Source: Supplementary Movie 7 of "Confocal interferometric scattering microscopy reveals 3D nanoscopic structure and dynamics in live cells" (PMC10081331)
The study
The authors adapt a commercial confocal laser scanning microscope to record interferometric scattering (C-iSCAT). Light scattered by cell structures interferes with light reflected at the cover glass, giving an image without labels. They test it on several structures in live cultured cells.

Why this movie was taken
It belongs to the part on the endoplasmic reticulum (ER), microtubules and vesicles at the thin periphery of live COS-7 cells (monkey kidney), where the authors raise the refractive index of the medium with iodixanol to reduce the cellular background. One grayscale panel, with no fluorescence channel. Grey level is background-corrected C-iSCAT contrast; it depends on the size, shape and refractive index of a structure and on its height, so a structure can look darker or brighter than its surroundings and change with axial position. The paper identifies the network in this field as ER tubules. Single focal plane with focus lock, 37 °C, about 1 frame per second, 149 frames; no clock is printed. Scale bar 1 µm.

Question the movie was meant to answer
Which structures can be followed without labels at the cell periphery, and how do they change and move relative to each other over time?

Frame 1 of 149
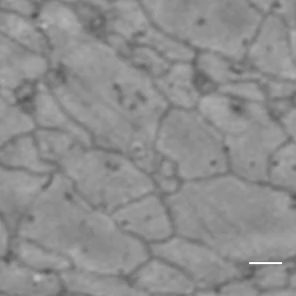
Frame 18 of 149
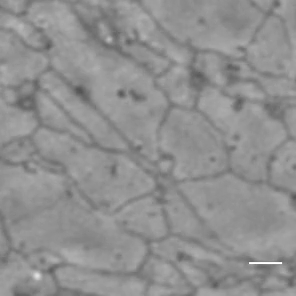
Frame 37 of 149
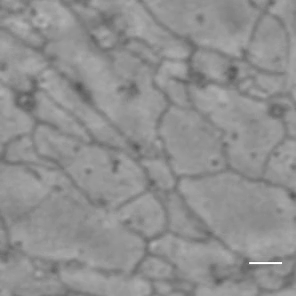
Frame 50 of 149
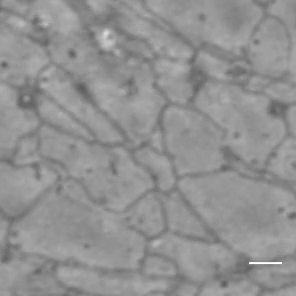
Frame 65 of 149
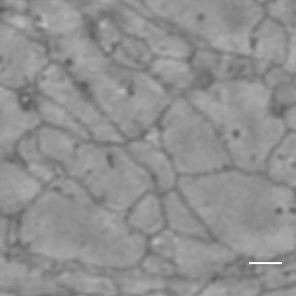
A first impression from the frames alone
Two new tubules appear within about 5 s on nearly one line, on opposite sides of the central node. Seen: the strand across the left polygon appears at frame 13. The strand across the right-hand polygon appears at 17-18. Both point at the central node and together form a nearly straight path several µm long. Streaks lie faintly along parts of the path in the left polygon at frames 1-9 and in the right polygon at the start. The crowded node then opens into loops. Inference: both strands may have followed one microtubule or bundle passing under or over the node, so that a single track event remodelled two polygons and loaded the junction between them. The notes treat the strands as separate events. Both could also be tubules settling into focus after a common height change.

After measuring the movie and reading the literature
One ER tubule probably shoots across two meshes
In one event, two strands that appear a second apart on one line in a cell's membrane network are probably a single tube shooting 4-5 micrometres past a crowded junction, an event the source paper already shows as sliding along microtubules.

Two limits come first. This is one event in one unlabelled cell, and the moment when a tip would pass the node falls between two frames. Paired collinear onsets are not above chance elsewhere: 2 against 0.57 in Movie 6, which is the same recording, and 1 against 1.08 in Movie 2, another cell.

The observation holds, with one change of timing. The strand at frame 13 is a first attempt about 0.1 µm to the side; by frame 15 it has left the final line. The lasting left strand begins at frame 16 with a dark free tip. In frame 17 the right polygon contains a dark segment, and by frames 18-19 the whole right strand is present. The lag is one frame, about a second. The strands differ by 2° and lie within 0.08 µm of one line. A neighbouring tubule and the sharpness of the image do not change, so a general focus shift is unlikely.

The simplest reading is one tubule whose tip ran past the node (about 65%). In frame 17 the right strand is darkest far from the node and its last fifth is still empty, as for a leading tip. A new strand then lies beside the old tubule at the node, and small loops open. Against this, the part next to the node is still at baseline in frame 17 and the link into the node is faint until 18. A separate strand or moving segment on the right is therefore a real rival (about 28%).

The idea of one shared track is weaker than it looked. The right strand lands on a faint streak, but other parallel streaks are as dark and 16% of displaced lines are darker. The left strand's final line is on no streak; its failed first attempt was. That the streaks are microtubules is the paper's assignment. Motor drive and membrane continuity were not tested.

The paper already presents the event. Figure 4f prints this field at 0 and 20 s with arrows in both polygons and calls it ER sliding along two visible microtubules; Figure 4g plots the flow; the text gives about 2 µm/s. Figure 3f shows sliding in another cell. Sliding along existing microtubules is described as the major ER movement in cultured cells. What is left is detail seen once: the failed attempt, the one-frame succession and the loops. Faster imaging with ER and tubulin labels, catching a tip inside a node, would settle it.

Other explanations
1) Two separate strands, the right one on its own track or arriving as a detached or moving segment (about 28%). For: at frame 17 its part next to the node is at baseline and the node link is faint; several parallel streaks exist, so collinearity is less surprising. Against: one-frame succession, 2° and <0.08 µm alignment, empty end at frame 17 filled at 18. Growth outward from the node as an ordinary tubule fits poorly, since the near part is the palest.
2) Tubules coming into focus (about 5%). For: contrast depends on height, no z-stack, and the part-by-part darkening at frame 17 could be local height. Against: a free tip at 16, sideways change at 13-16, neighbours and sharpness unchanged.
3) Sideways sweep of an existing tubule (about 2%). For: the frame-13 strand shifts. Against: no strand leaves the right polygon.
4) Splice, drift or noise (<1%): smooth differences; frame 17 change is several baseline sd.

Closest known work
Nearest: PMC10081331 (source, opened). Same event, same reading as ER sliding on microtubules. Left over: the first attempt, the one-frame succession on both sides of the node, and the loops, each seen once.
PMC7090928 (opened): introduction calls sliding on existing microtubules the major ER motility in cultured cells, usually motor-driven; its own data are reconstituted.
PMC8472773 (review, opened): motor-driven sliding seen many times, tubules meet and fuse; nothing on a tip passing a node in the passages read.
PMC5021524 (opened): tubules form, retract and slide along one another; free ends unstable.
PMC8355327 (opened): established tubules, not growth.
Friedman 2010, cited for ER sliding, was not opened: the id I guessed was not in the open collection.

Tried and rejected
Focus change. Splice or drift. Frame 13 as onset of the lasting strand. First kymograph with a straight bridge missed the strand at the node; redone with a traced path. Earlier streaks as proof of a shared track: left final line +0.7, right 16% rank. General streak-landing in Movie 6: 67% of 51 onsets darker beforehand than displaced lines, only suggestive. Collinear pairs as a recurring behaviour: 2 vs 0.57 in Movie 6 and 1 vs 1.08 in Movie 2, not above chance. The detector first missed the right strand at its centre because a stronger nearby peak suppressed it. Label channels of Movies 2 and 4: files are grey.

